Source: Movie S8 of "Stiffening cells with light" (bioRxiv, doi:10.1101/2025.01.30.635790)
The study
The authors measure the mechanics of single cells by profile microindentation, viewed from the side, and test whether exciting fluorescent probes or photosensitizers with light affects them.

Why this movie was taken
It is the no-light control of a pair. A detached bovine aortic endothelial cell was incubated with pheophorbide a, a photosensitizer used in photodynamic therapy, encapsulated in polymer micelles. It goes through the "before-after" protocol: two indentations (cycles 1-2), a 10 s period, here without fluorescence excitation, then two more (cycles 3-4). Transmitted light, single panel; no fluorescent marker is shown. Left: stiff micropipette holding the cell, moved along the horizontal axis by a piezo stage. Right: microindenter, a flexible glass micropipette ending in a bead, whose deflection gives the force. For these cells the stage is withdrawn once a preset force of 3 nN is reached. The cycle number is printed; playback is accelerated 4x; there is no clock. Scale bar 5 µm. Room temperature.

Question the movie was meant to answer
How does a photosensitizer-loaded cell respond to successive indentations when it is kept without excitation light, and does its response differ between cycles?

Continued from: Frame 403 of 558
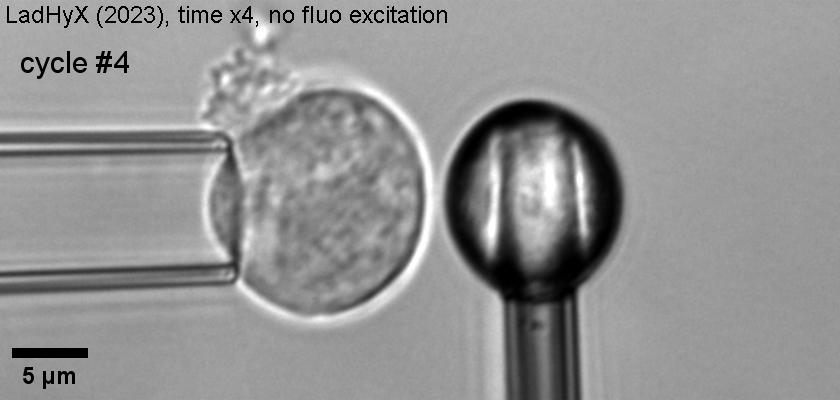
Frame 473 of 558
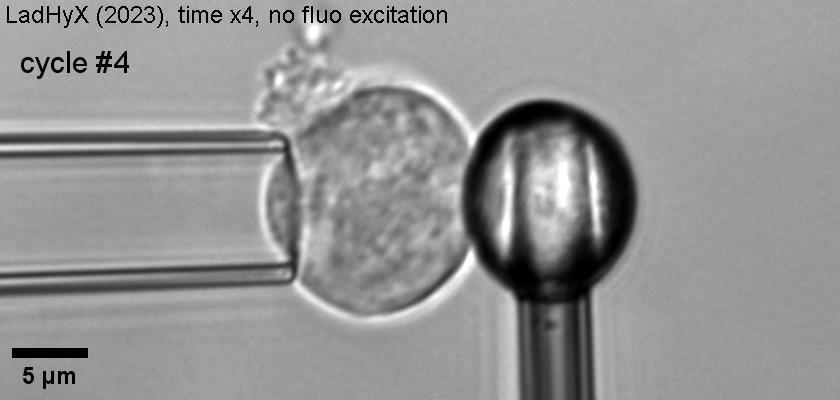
The cell is now in its fourth loading, and its response repeats that of cycles 2 and 3. The pipette advances steadily by about 3.8 µm, and the cell meets the bead a little before the middle of this advance. At first the cortex dents with almost no bead movement. The cell then passes on a rising share, almost half of each step, and ends about 1.3 µm shorter with the bead deflected by about 0.9 µm.

At the same pipette position, cycles 2 and 3 gave the same deflection to within about 0.02 µm. Any softening or stiffening is therefore small. The contact widens progressively, again fitting passive recruitment of cortex and cytoplasm, and the sides bulge by the same 0.2-0.3 µm in full width.

No sudden yield or bleb appears and the cap deepens by less than 0.1 µm, so membrane and cortex still hold together. The load has not reached the earlier maxima, but without excitation the photosensitizer-loaded cell shows no clear cumulative weakening so far.

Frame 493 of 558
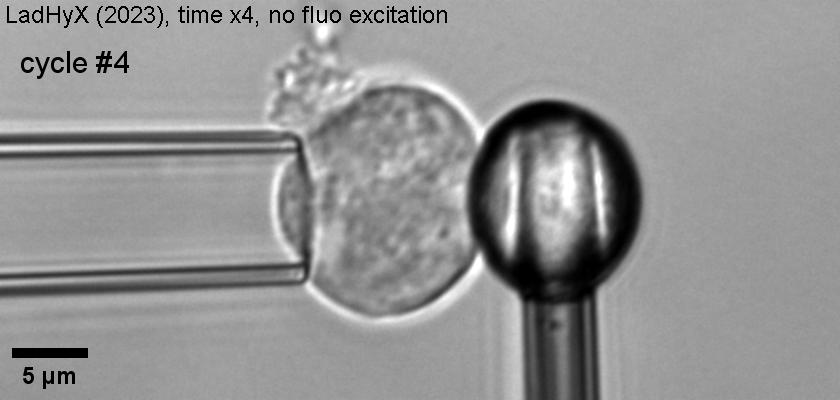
The cell reaches the end of its fourth loading and still pushes back much as it did in the earlier cycles. The pipette advances steadily by about 1.0 µm, carrying the bead about 0.5 µm, so the cell again passes on about half of the push. At the peak it is about 1.8 µm shorter than at first contact, with the bead deflected by 1.4 µm, as in cycles 1 and 2. At equal pipette positions the deflection agrees with cycles 2 and 3 to within a few hundredths of a micrometre. Taken over the deeper half of the dent, resistance per unit shortening is about 6% below those cycles, too little to call softening in one cell, and it is certainly not stiffening.

In the last frame the pipette has begun to withdraw, by nearly 0.2 µm, and the bead follows it almost one for one. The force limit has therefore been reached, and the broad contact gives back its load first through the bead, before the cell visibly re-extends.

The cap remains shallow. No sudden yield or bleb appears, so membrane and cortex seem intact; recovery remains to be seen.

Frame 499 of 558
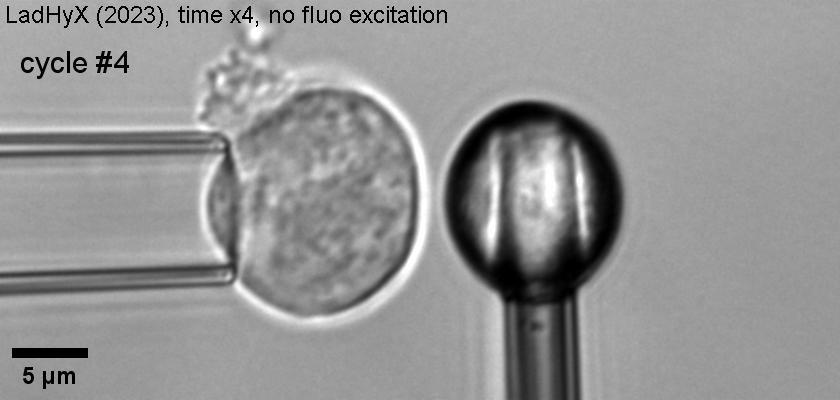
The cell has been released from its fourth push and recovers about as fast as after each earlier one. The pipette withdraws steadily by about 4.7 µm. While contact lasts, the bead springs back fully and the shrinking dent lets the cell re-extend by about 1.5 µm. From rim to free side it reaches about 11.9 µm, 0.2-0.3 µm short of its length before this push, as a gap of nearly 2 µm opens. Recoil of this size again points to elastic storage, probably by the tensed cortex, while the shortfall and a slightly flatter, wider outline match the slow viscous remainder seen just after earlier releases.

At the last contact the bead is drawn about 0.2 µm toward the cell, slightly less than after the first two pushes, and is back at its free position by the end of the interval. This is consistent with the weak adhesion seen before; no tether appears.

The cap stays at its earlier depth and no bleb forms. Thus four pushes without excitation have produced no visible damage and no clear difference in response between cycles.

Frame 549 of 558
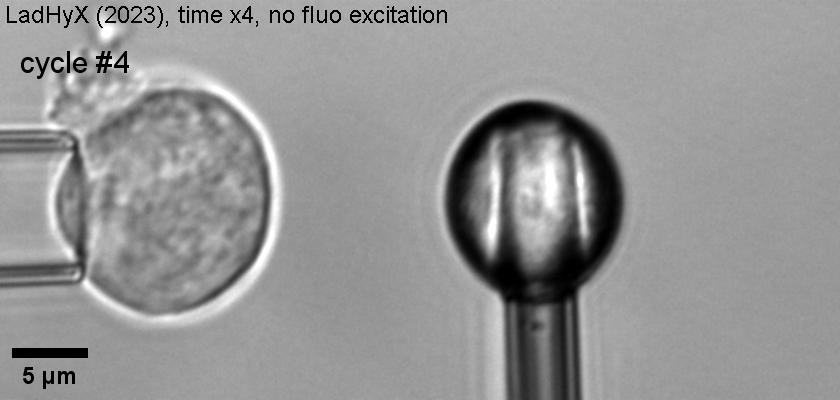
The cell is resting unloaded after its last push, and it settles to the same shape as after the first three. The pipette carries it about 10 µm further from the bead early in the interval, then holds it still. Its length from rim to free side creeps from about 11.9 to 12.1 µm, fast at first and then slowly, and its free side rounds again. The shortfall at release was therefore a slow, viscous part of the recovery, much as after each earlier push.

The bead remains at its free position throughout the retreat, so this time no residual pull spans the gap. That makes simple drag a poor explanation for the faint pull during the retreat after cycle 1, made at the same speed.

The granules keep their places and the cap in the pipette does not grow, so cortical tension probably still balances the suction, with no resolvable creep. No delayed bleb or swelling appears. Kept without excitation, this photosensitizer-loaded cell has deformed and recovered alike in all four cycles, as far as its outline and bead deflection can show. This fits a largely inactive photosensitizer, though small changes in stiffness or dissipation in one cell cannot be excluded.

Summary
A detached endothelial cell behaves as a tensed actomyosin cortex around a nearly incompressible interior. Each push dents it, engages more cortex and cytoplasm and bulges its sides by about 0.4 µm in full width; release lets it recoil at once, then creep back. The movie is given in frames because it has no clock.

In cycle 1 the cell is dented slowly to frame 48, pushed abruptly between frames 48 and 49, relaxes under load to 61, recoils by 65 and rests to 117. Cycle 2 loads it through frames 189-205, with release by 221 and rest to 261. After the interval containing the planned 10 s without excitation, cycle 3 loads it through 333-347, with release by 359 and rest to 401. Cycle 4 loads it through 473-492, with release by 499 and rest to 549.

The cell shortens by about 1.7-1.8 µm for 1.4 µm of bead deflection in cycles 1, 2 and 4. Cycle 3 is turned back earlier, at 1.5 and 1.3 µm. Most of the shape returns within a few frames; the last 0.1-0.2 µm returns slowly during each rest. No bleb appears.

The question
Kept without excitation, the photosensitizer-loaded cell dents, resists and recovers alike in all four cycles. At equal pipette position the bead deflections of cycles 2 (frames 189-205), 3 (333-347) and 4 (473-492) agree to within a few hundredths of a micrometre. Over the deeper half of the dent, bead deflection per unit shortening is 1.02 before the pause and 1.03 and 0.96 after it. There is no stiffening, and a softening of 6% in cycle 4 is too small to interpret in one cell. Cycle 1 matches in its slow part; its abrupt step transmits more force, which then relaxes.

The same measure on the paired excited cell (Movie S9) gives 1.59 before excitation and 1.87 and 2.10 after it, so a stiffening of that size would have been seen here. That cell was also stiffening between cycles 1 and 2, before its excitation (1.25 to 1.59), so the pair alone does not isolate the effect of light.

The movie answers the question well for this cell. One cell, with the pause itself not identifiable and uptake of the photosensitizer not visible, cannot prove that the photosensitizer was inactive.

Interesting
1. The cell tugs the bead about 0.2-0.25 µm toward itself just before separation, in every cycle. The pull is 14-17% of the peak deflection, close to the adhesive pull of 14% in one published example on this cell type (PMC4746699). A fainter pull, below 0.1 µm, lasts through the retreat after cycle 1, weakens in cycles 2 and 3 and is absent in cycle 4. It could be an unseen membrane tether; drag should not change between cycles at the same speed. In the excited cell the bead is pulled 0.5-0.6 µm across a visible gap after excitation. Confidence is high for the last-touch tug, moderate for adhesion, low for tethers. A membrane dye, passivated beads and varied withdrawal speeds would test this.

2. The cell's cap in the pipette deepens by nearly 0.2 µm over the first two cycles, mostly in cycle 2, and then stays there, while its length recovers fully. Squeezing may ratchet cortex past the rim until suction and tension balance. Confidence is fairly high for the step, low for its cause. Varying the suction, a no-push control and cortical actin labelling would test it.

3. A granular clump stays beside the cell at the rim throughout. It could be blebbed material from earlier injury, a fragment of another cell, or aggregated micelles. Confidence that it is attached to the cell or rim is fairly high, but its origin is unknown. Membrane and viability dyes, pheophorbide a fluorescence imaged after the test, and micelle-free controls would help.

